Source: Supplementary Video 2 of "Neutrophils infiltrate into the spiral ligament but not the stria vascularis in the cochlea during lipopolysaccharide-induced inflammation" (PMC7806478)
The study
The authors surgically expose the cochlea of living, anaesthetised mice, leaving its bone intact, and film immune cells in the lateral wall, which includes the stria vascularis and the spiral ligament. Inflammation is induced by injecting lipopolysaccharide (LPS) into the middle ear through the eardrum.

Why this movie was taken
It shows the lateral wall 1 day after LPS; a companion movie shows an untreated control. The mouse is LysM-GFP +/-: green marks GFP-positive cells, mainly neutrophils, with certain monocytes or macrophages dimmer. Red is Texas Red-dextran (70 kDa) injected intravenously to show blood vessels. Blue is second-harmonic signal from cortical bone. Single panel; the stria vascularis and spiral ligament are not labelled in the frames. The printed clock runs from 0 to about 55 min 56 s. The methods give z stacks of 50-58 planes, 1 µm apart, every 60 s for cell migration; whether this exact file used that interval is unsure. Scale bar 50 µm.

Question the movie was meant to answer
1 day after LPS, where are the GFP-positive cells relative to the blood vessels, and how, if at all, do they move?

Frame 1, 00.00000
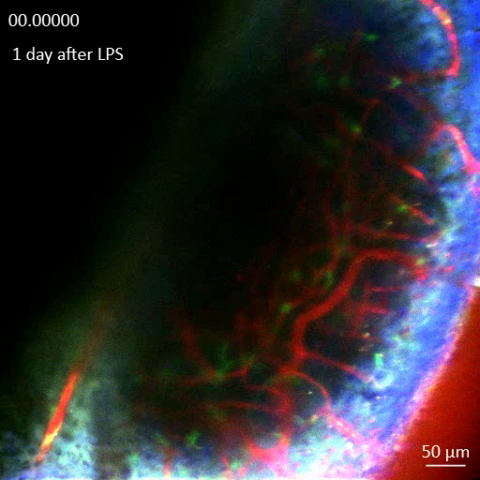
The cochlear lateral wall lines the inside of the bony capsule. Capillaries of the stria vascularis support the ion pumping that maintains the endocochlear potential, and their tight blood-labyrinth barrier normally restricts the entry of plasma proteins and leukocytes. The spiral ligament, between the stria and the bone, has its own vessels and resident macrophages. LPS in the middle ear probably acts through TLR4 on resident and stromal cells, whose cytokines and chemokines make the endothelium adhesive and draw in neutrophils. The movie tests whether such cells are here one day later, and whether they crawl, stick or patrol.

The vascular bed is perfused at this point: dextran fills a wide, winding vessel and its finer branches, with no obvious plume of leakage around them. Scattered LysM-GFP cells lie mostly beside or between these vessels, several along the wide one, so many have probably already left the blood, though overlap in depth could mislead. Compact cells fit neutrophils. A dimmer, branched profile at a vessel junction could be a macrophage or several touching cells. The dark interior may simply be too deep to image, so it cannot be called cell-free. The dextran-rich area outside the bone could be a large vessel or pooled tracer. A single frame cannot show migration.

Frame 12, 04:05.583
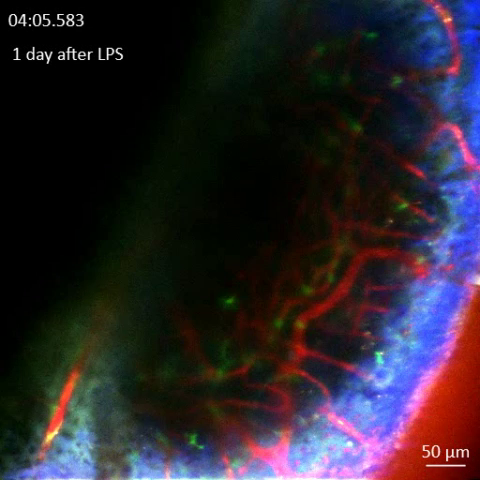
Some GFP-positive cells are now moving while others hold their place, so the inflamed lateral wall contains both motile and arrested or resident cells. Beside the wide vessel, two compact cells have each moved about 25 µm in four minutes, roughly 6 µm/min, one approaching the wide vessel and the other running alongside it. That fits neutrophil crawling and is far slower than carriage in flowing blood. A third cell appeared at the vessel's bend by the first time step and has since crept about 12 µm along the wall, roughly 4 µm/min, perhaps on the endothelium or sitting just outside it; the overlap cannot separate these.

A bright cell newly appears in the dim interior, away from the wide vessel. It could have crawled up from deeper tissue or arrived by blood and arrested; the clock's 82 s steps leave its route unseen. Its detection shows that at least this part of the interior can be imaged.

Cells near the bone and at vessel junctions stay put, as does the branched profile, consistent with a macrophage. The vessels remain perfused without an obvious new leak.

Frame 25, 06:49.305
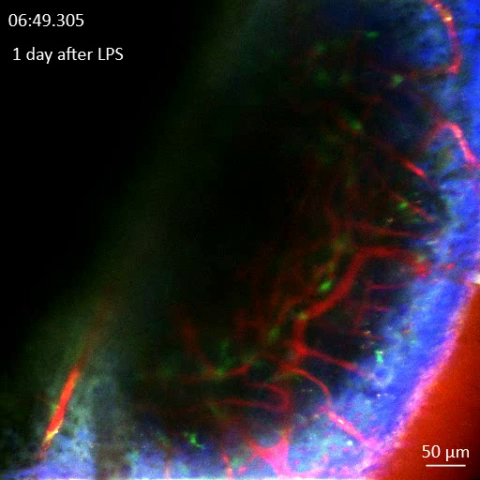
Several LysM-GFP cells crawl through the perivascular niche at once, and in opposite directions. This argues against tissue drift or flow as the cause and favours active migration, probably by neutrophils. One cell beside the wide vessel advances along it by about 23 µm in 2.7 minutes, roughly 8 µm/min, becoming brighter and more elongated, as a polarised crawling cell would, although a change in depth could also brighten it. Its neighbour below travels about 16 µm the other way. The cell at the vessel's bend keeps creeping along the wall, about 10 µm more at the same slow pace; intravascular crawling or migration just outside the vessel would both fit.

The bright interior cell is gone by the next clock step. It may have detached into the blood after a brief arrest, or moved out of imaging depth.

The branched profile and the cells near bone keep their places, consistent with residents or firmly held recruits. Dextran still fills the vessels, with no obvious new leak.

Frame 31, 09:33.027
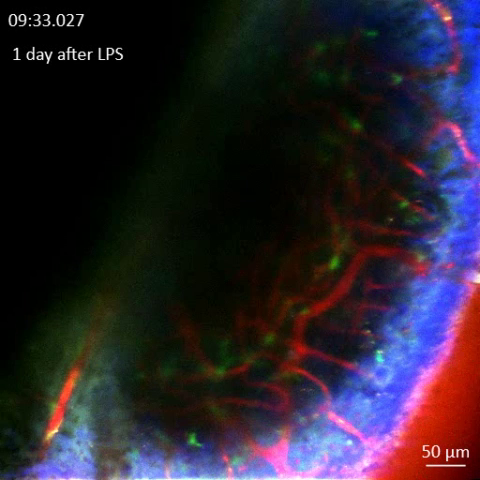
The GFP-positive cells beside the wide vessel keep crawling, but at very different speeds, as expected if each responds to local adhesion and guidance cues. The leading cell, probably a neutrophil, covers about 32 µm in 2.7 minutes, roughly 12 µm/min, with nearly equal progress in each clock step. Its persistent direction suggests sustained front-rear polarity rather than random jostling. Its course now diverges from the wide vessel toward finer branches and a dim GFP-positive patch, favouring movement through tissue or along a smaller vessel over crawling inside the wide one; overlapping depth leaves this unproven.

Its neighbour below continues the opposite way, but only about 8 µm, while the cell at the vessel's bend barely advances and becomes dimmer and flatter. It may be spreading on the wall or leaving the imaged depth.

A GFP-positive cell near bone changes outline without travelling, so holding position does not mean inactivity; it may be probing its surroundings. Dextran still fills the vessels, with no obvious new leak.

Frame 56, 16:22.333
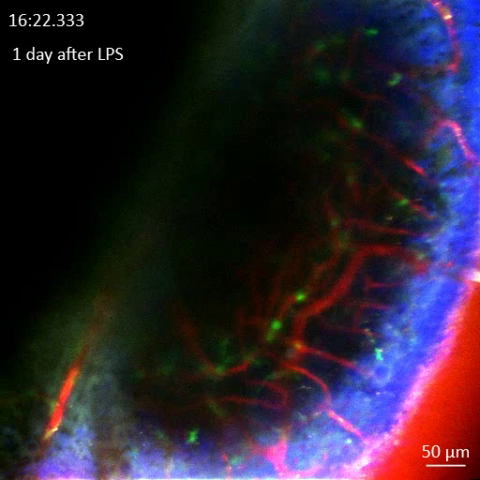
LysM-GFP cells, probably neutrophils, now travel in loose file along one slender dextran-filled vessel parallel to the wide vessel, so this vessel's wall or its surroundings may provide a shared migration route. At clock 10:54 the leading cell and a second cell just ahead of it form one long profile. By 12:16 they have parted: one lies at the dim patch and then, much dimmer, creeps on along the vessel beyond it, while another lies about 30 µm back on the opposite course, so one of them has probably turned round.

A further bright cell is first detected lower down at 10:54, risen from depth or newly arrested from blood. It then covers about 44 µm in 5.5 minutes, roughly 8 µm/min, with the second cell following at similar speed but in uneven steps, as in crawling with pauses.

The dim cell at the wide vessel's bend also reverses. It crawls back round the bend to the vessel's junction, about 50 µm at 7 µm/min, and brightens there.

Alignment with these vessels weakens the idea of free movement through tissue, but the cells could be inside them or just outside. Cells near bone reshape in place, and the vessels show no obvious new leak.

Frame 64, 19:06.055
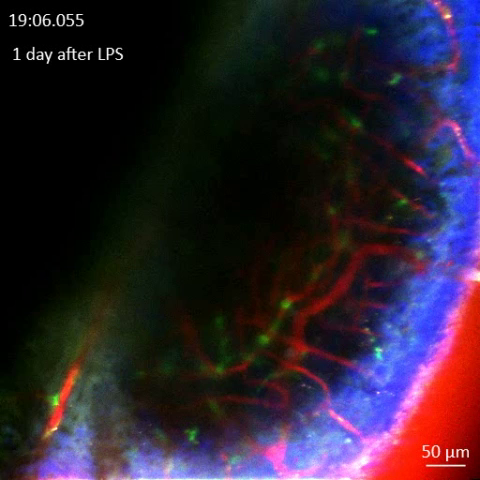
Two LysM-GFP cells, probably neutrophils, keep following each other along the slender vessel toward its lower junction, so the shared route now extends over successive steps. The front cell advances about 25 µm in 2.7 minutes at a fairly steady 9 µm/min. Its follower nearly halts for the first step, covering only about 5 µm, then about 16 µm in the next. Such pausing and restarting fits adhesive crawling, not transport by blood, and the unequal pace argues against tissue drift. Whether they are inside the vessel or along its outer wall remains unclear. The cell at the wide vessel's junction edges round it and fades by 19:06, probably into depth.

Another GFP-positive cell first appears at 17:44 beside the isolated bright vessel on the opposite side of the field. It is stretched along a faint dextran-filled line that meets this vessel from one side, then more compact and touching the vessel's edge by 19:06. It has probably come along a fine side branch, inside or outside it, rather than through open tissue.

Cells near bone largely hold position, and the vessels remain perfused without an obvious new leak.

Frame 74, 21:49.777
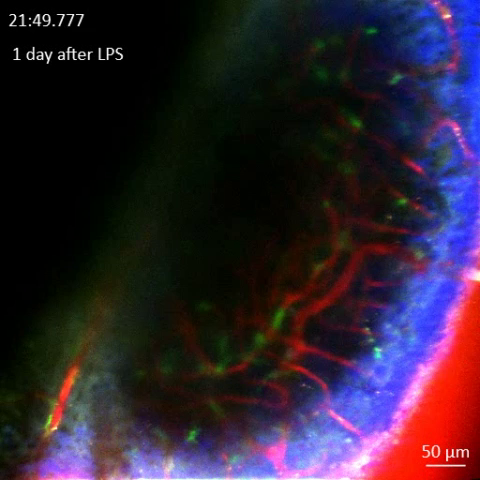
The LysM-GFP cells in file, probably neutrophils, have swapped roles on the slender vessel: the front cell now nearly halts, while the follower advances about 21 µm in 2.7 minutes and narrows the gap. The follower makes most of that distance in the first clock step, then slows and lengthens along the vessel. A local hold on the front cell, by adhesion, a narrow passage or a stop cue, could explain this, but the movie cannot tell which.

The GFP-positive cell at the isolated vessel now travels along its edge, about 29 µm at roughly 11 µm/min, and thins into a strip against it. Contact kept over successive steps makes chance overlap in depth less likely and fits crawling on the vessel wall, probably its outer side, though entry into the vessel is not excluded.

A faint GFP-positive profile appears in the interior by 20:27, probably a cell rising into imaging depth. Cells near bone mostly stay put, and dextran shows no obvious new leak.

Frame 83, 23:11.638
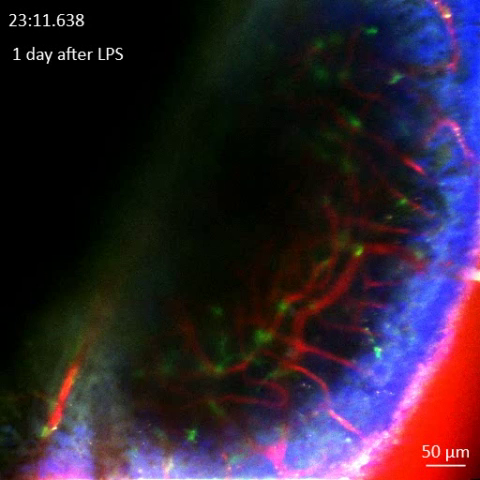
A compact LysM-GFP cell, probably a neutrophil, is suddenly at the wide vessel where it turns toward bone, a spot empty one clock step (82 s) earlier. Its signal overlaps the dextran, so it may have come in the blood and just arrested on the endothelium. It could also have risen from depth or crawled from the dim GFP-positive patch nearby, and later steps should show whether it holds.

On the slender vessel, the follower's elongated profile is replaced by a compact one about 16 µm farther back, while the profile at the front cell's position grows larger. Either the follower reversed and rounded up, or it caught up with the front cell and a third cell took its place. The movie cannot decide between these.

At the isolated vessel, the crawling cell continues about 18 µm to the visible end of the vessel, roughly 13 µm/min, and becomes compact. The faint interior cell shifts about 16 µm, so it too is motile. Cells near bone hold position, with no obvious new leak.

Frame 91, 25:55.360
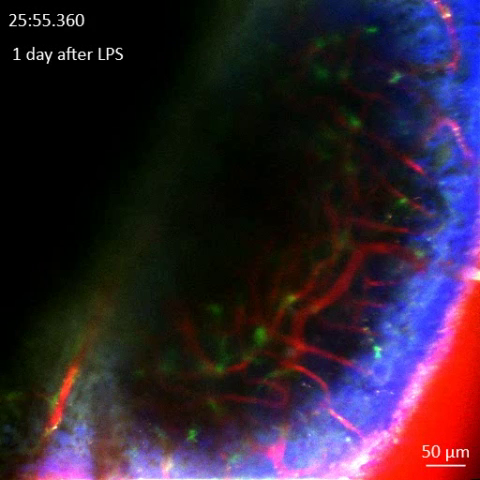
The vessel-associated LysM-GFP cells are mostly arresting, releasing and changing course rather than accumulating. The probable neutrophil on the wide vessel holds its place through 24:33, then is gone by 25:55 with no matching cell nearby. Brief adhesion to the endothelium followed by release into flowing blood would explain this, and its overlap with the dextran fits a cell inside the vessel, although movement out of imaging depth remains possible.

On the slender vessel, the compact rear cell moves away from the lower junction over both clock steps, about 15 µm in all, or 5 µm/min. That favours the reversal proposed earlier, though a third cell travelling that way would look the same. The front cell stays put and tightens into a rounder profile, as a held, less polarised cell might. Farther along the same vessel a much dimmer GFP-positive cell creeps ahead of them in that direction at a similar slow pace, perhaps a monocyte.

At the isolated vessel, the cell at its end shifts slightly and fades by 25:55, probably leaving the imaged depth. The faint GFP-positive strip on the edge farther back is a lasting feature seen before it came, not its return. Cells near bone hold position, with no obvious new leak.

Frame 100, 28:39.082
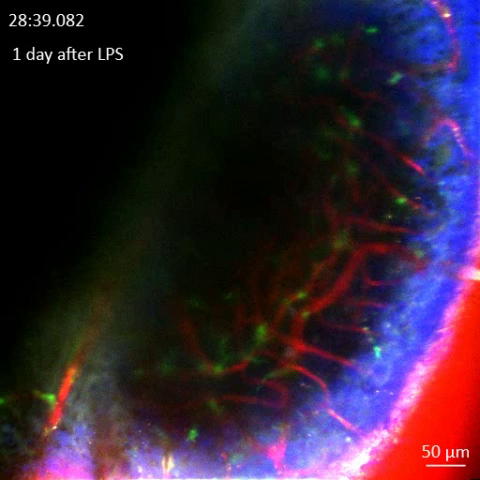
LysM-GFP cells, probably neutrophils, continue to reach vessel walls and resume crawling rather than settle. One appears beside the wide vessel just above its bend by 27:17, where only a faint trace lay before, then moves about 10 µm toward the bend by 28:39, roughly 7 µm/min. That pace fits adhesive crawling; whether it arrived from the blood or from depth is unknown.

On the slender vessel, the compact rear cell keeps moving away from the lower junction, about 14 µm at 5 µm/min, leaving a dimmer profile behind it: a trailing part or a second cell. The front cell, rounded before, lengthens again without travelling, perhaps repolarising.

At the isolated vessel, a cell first seen about 20 µm to one side reaches its edge one step later, along the same dextran-filled side branch as the cell that arrived at 17:44. The branch now stands out more clearly, so this is probably a repeated vascular route rather than passage through open tissue. Another GFP-positive profile lies farther out along the same line.

In the interior, the single faint cell gives way to two elongated profiles, consistent with one moving and another entering imaging depth. Cells near bone hold position, with no obvious new leak.

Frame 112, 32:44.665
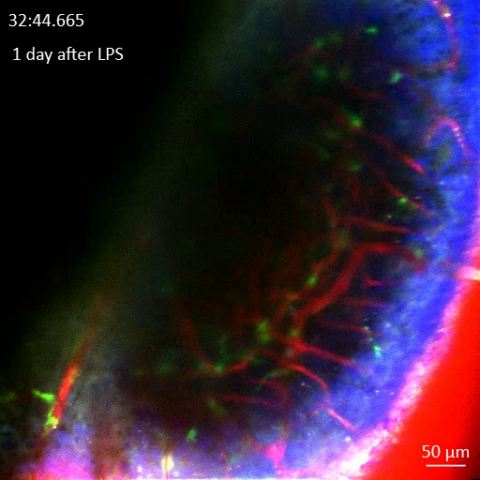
LysM-GFP cells, probably neutrophils, now follow one another to the isolated vessel along its side branch, suggesting a shared path or a local cue there. The cell that had just reached the vessel edge turns and crawls down it, slowly at first, then about 24 µm in the last clock step, joining GFP signal already at the visible end. Meanwhile the profile farther out closes in along the branch at roughly 15-18 µm/min in its last two steps and reaches nearly the same contact point by 32:44, with processes extended. The cell first seen at 17:44 made a similar approach and turn; either could be within the branch or on its outside.

On the slender vessel, the rear cell keeps retreating, about 24 µm at 6 µm/min, while the held front profile begins to resolve into two parts. The cell beside the wide vessel passes the bend and advances about 29 µm toward the junction, at 7 µm/min, repeating the route and pace of the earlier cell that crawled there. Such opposite courses still favour individual steering. Both interior profiles are lost, probably to depth. Cells near bone hold position, with no obvious new leak.

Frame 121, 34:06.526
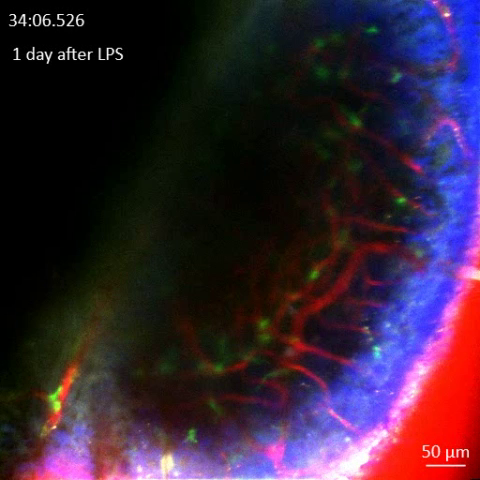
Two probable neutrophils now meet where the side branch joins the isolated vessel. The outstretched LysM-GFP cell shifts about 15 µm in 82 s, roughly 10 µm/min, and turns off the branch onto the main vessel, as a cell rounding a branch point would. The lower lobe of the profile lies about 20 µm back along the vessel from where the other cell had been at 32:44, while GFP at the visible end has largely gone, so that cell has probably doubled back to join it. A single two-lobed cell remains possible. Dextran stays as bright beneath the cells as before, so nothing here shows them displacing plasma, and their side of the endothelium is still open.

On the slender vessel, the rear cell retreats another 8 µm, while the held front profile stays in two parts, either one cell reshaping or two cells. The cell on the wide vessel reaches its junction and dims, perhaps deeper on the far side of the wall. Dextran shows no obvious new leak.

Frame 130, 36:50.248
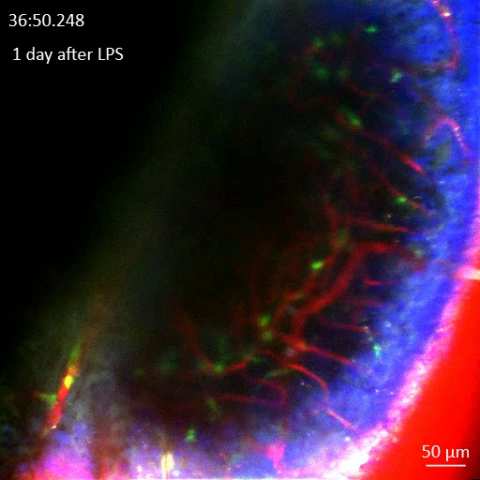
LysM-GFP cells, probably neutrophils, now travel along the isolated vessel away from its visible end, opposite to the earlier arrivals, so this vessel does not impose one direction on them. The two-lobed profile at the branch separates: by 35:28 two linked parts lie higher on the vessel, and by 36:50 a compact body trails a dimmer, stretched one. This makes two cells much more likely than one. On that pairing they moved about 35 and 55 µm in 2.7 minutes, roughly 13 and 20 µm/min, still a crawling pace. They overlap the dextran, but it does not dim beneath them, so a place in the lumen or against the wall cannot be told apart.

Another GFP-positive profile occupies the side branch by 35:28 and nears the main vessel by 36:50, supporting its use as a repeated route.

On the slender vessel, the retreating cell slows to about 5 µm/min and shifts to the vessel's edge, perhaps turning, with a dimmer profile creeping the same way far behind it. On the wide vessel, the dimmed cell edges round the junction. The held pair and the cells near bone barely move, and no new leak is evident.

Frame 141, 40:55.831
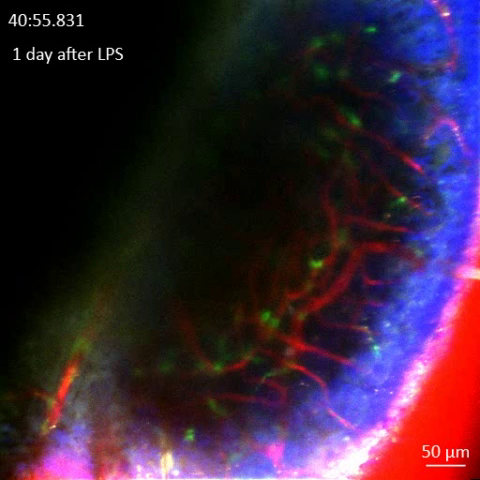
The LysM-GFP cells, probably neutrophils, keep turning over at vessel walls, with brief stops balanced by departures. One appears on the middle of the wide vessel at 38:12, stretched along its axis and overlapping dextran, and is gone by 39:33. This repeats the earlier short stop there and fits transient adhesion in flowing blood, though a change in depth remains possible. The cell at the junction is lost after 39:33, and by 40:55 a new one sits at the bend. Another, deeper in the tissue between finer vessels, is seen for two steps and then lost.

At the isolated vessel, two cells leave in opposite directions: the side-branch cell turns down toward the visible end, while the compact cell moves about 19 µm the other way by 38:12 and then continues deeper. Both dim as they go, which fits crawling out of the imaged depth.

On the slender vessel, the retreating cell stops and bends across the top of a small loop, while a dimmer profile creeps up behind at about 4 µm/min, now clearly separate. Near the lower junction, the held pair ends side by side, the lower profile having moved about 19 µm over four minutes, which supports two cells. Cells near bone stay put, with no obvious new leak.

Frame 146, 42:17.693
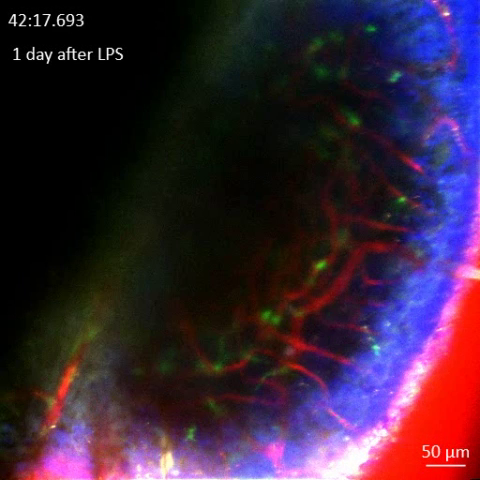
The probable neutrophil that had stopped and bent on the slender vessel realigns with the vessel's axis, as a paused crawling cell might when it re-forms a front and rear. Its body goes from lying across the vessel to stretched along it, shifting only about 5 µm in 82 s. This is a change in polarity more than travel, and one step does not show which way it will go. The pair near the lower junction stays side by side, so local adhesion or confinement probably still holds both cells.

At the isolated vessel, the faint GFP-positive profile at the far end appears to shift roughly 15-20 µm farther along the same line and thins. That fits continued crawling away from the vessel's visible end, though fading into depth is also likely.

Two GFP-positive cells near bone change outline without leaving their places, one drawing in a side extension and becoming more compact, so holding position still goes with active shape change. Dextran fills the vessels, with no obvious new leak.

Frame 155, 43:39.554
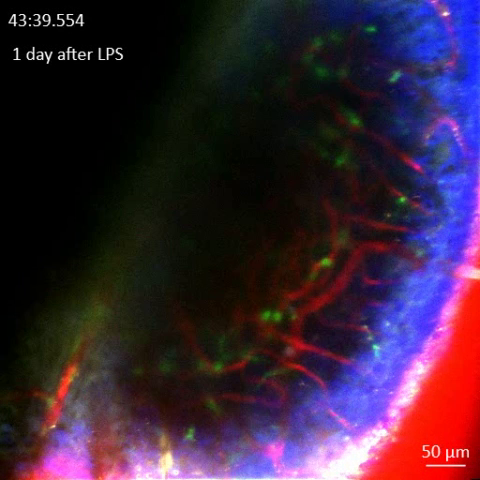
The probable neutrophil that had realigned on the slender vessel now resumes crawling in its earlier direction, away from the lower junction. Its body advances about 7 µm in 82 s, roughly 5 µm/min, and becomes compact. The previous stop was therefore probably a pause with repolarisation. The dimmer profile about 25 µm behind it keeps creeping the same way; having trailed separately for many minutes, it is probably a second cell rather than a tail.

Near the lower junction, the held pair resolves into two rounded bodies with a clearer gap, which strengthens the two-cell reading. Their compact shapes and lack of net travel fit cells still held locally with little front-rear polarity. The faint cell at the wide vessel's bend creeps a few micrometres along the wall.

Farther up, a GFP-positive profile becomes distinct among the finer vessels where there was only faint signal. It may have crawled up into the imaged depth, but a nearby capillary loop dims in the same step, so a small focus shift could also reveal it. Cells near bone hold position, with no obvious new leak.

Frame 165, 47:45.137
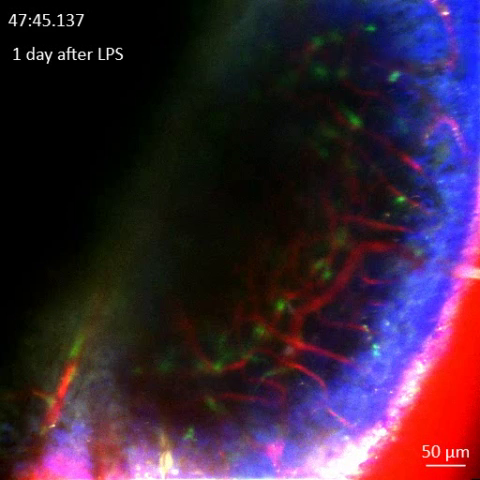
The two LysM-GFP cells, probably neutrophils, held near the lower junction release and part in opposite directions along the slender vessel. Their separation starts slowly and grows to about 40 µm by 47:45, at roughly 3-6 µm/min each. This settles the two-cell reading and favours individual steering over drift or flow.

Higher on that vessel, the bright cell turns back: it crosses the top of the small loop and starts down its other limb, about 20 µm in four minutes. The dim follower meanwhile climbs the first limb, so the two lie side by side across the loop while heading opposite ways. Dextran fades in this segment as in nearby capillaries, so a focus shift explains it better than a blocked vessel.

On the isolated vessel, a faint GFP-positive streak lies on the deep far stretch at 46:23, and by 47:45 a brighter, stretched cell sits about 25 µm nearer the visible end. A cell has therefore probably crawled up along this vessel from depth.

At the wide vessel, the faint cell from the bend creeps toward the junction. The profile newly distinct at 43:39 is lost by 45:01, in keeping with a focus change. Cells near bone hold position.

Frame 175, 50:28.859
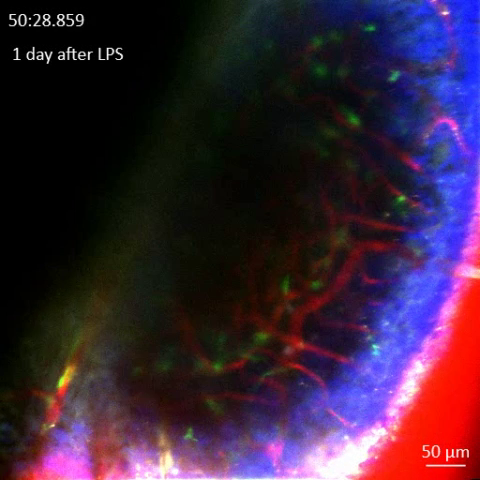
Probable neutrophils on and around the slender vessel now converge from opposite sides, so neither flow nor a single shared cue sets their direction. The upper member of the pair that parted near the lower junction speeds up, covering about 27 µm in 2.7 minutes (roughly 10 µm/min), elongates, and leaves the slender vessel at its bend toward finer, deeper branches. From above, the bright cell that had turned back continues down the loop's second limb, about 21 µm at 8 µm/min, while its dim companion moves on the other way. This settles them as two cells. The other parted cell shifts only slightly and flattens.

On the isolated vessel, the stretched LysM-GFP cell continues toward the visible end, then becomes compact, having moved about 44 µm at 16 µm/min. It now overlaps the dextran column, which does not dim beneath it, so lumen and wall remain equally possible.

At the wide vessel, the faint cell from the bend reaches the junction, the third to take this course. Cells near bone mostly hold position, with no obvious new leak.

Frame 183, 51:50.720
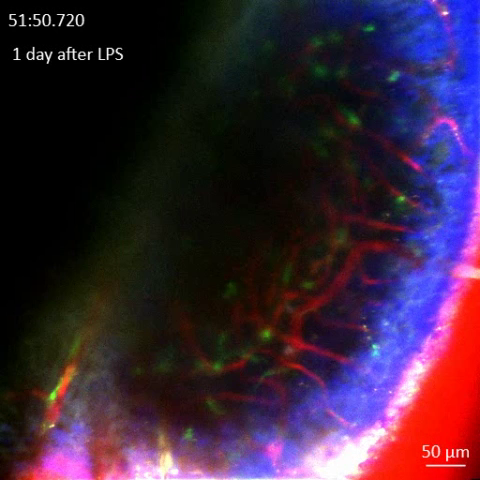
The probable neutrophils stay active at vessel walls, each at its own pace. On the isolated vessel, the LysM-GFP cell continues about 22 µm toward the visible end at its earlier 16 µm/min and reaches the side-branch junction, stretched along one edge. Its steady progress over successive steps makes a different cell emerging from the branch unlikely. Behind it, another faint profile appears on the deep far stretch, so a second cell may be following.

Beside the slender vessel, the two converging cells each advance about 10-15 µm and dim; the one that left the vessel's bend keeps climbing into the finer branches. The lower parted cell, flattened before, rounds up, brightens and shifts about 7 µm back toward the junction, perhaps losing polarity or adhering more firmly.

A faint GFP-positive profile appears among deeper capillaries, perhaps rising into imaging depth; some fine vessels also change visibility, so a small focus shift may contribute. Cells near bone hold position, with no obvious new leak.

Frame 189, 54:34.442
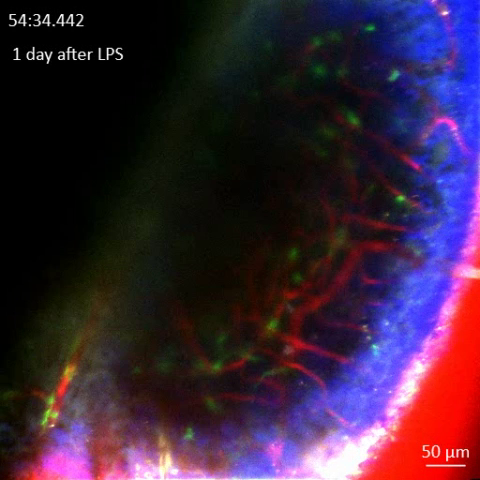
LysM-GFP cells, probably neutrophils, keep patrolling vessel walls and changing course late in the hour. On the isolated vessel, the cell at the side-branch junction enlarges and slows to about 8-11 µm/min as it moves toward the visible end by 53:12. It then stretches into several lobes reaching that end, either one cell extending protrusions or two in contact. Dextran remains beside it at 53:12; which side of the wall it follows is unresolved. The second cell from the deep far stretch advances about 28 µm by 53:12, then stops. Another faint profile appears farther out along the side branch, consistent with its repeated use.

On the slender vessel, the lower cell passes back through the junction and starts up the vessel, about 13 µm at 5 µm/min, so the earlier shift was a true reversal. Of the two upper cells, one climbs about 24 µm, then slows; the other nearly halts, then advances about 11 µm onto the same fine path. They are therefore following, not meeting, along the course by which a cell came in during the first minutes.

The faint interior cell is lost, probably to depth. Cells near bone hold position, with no obvious new leak.

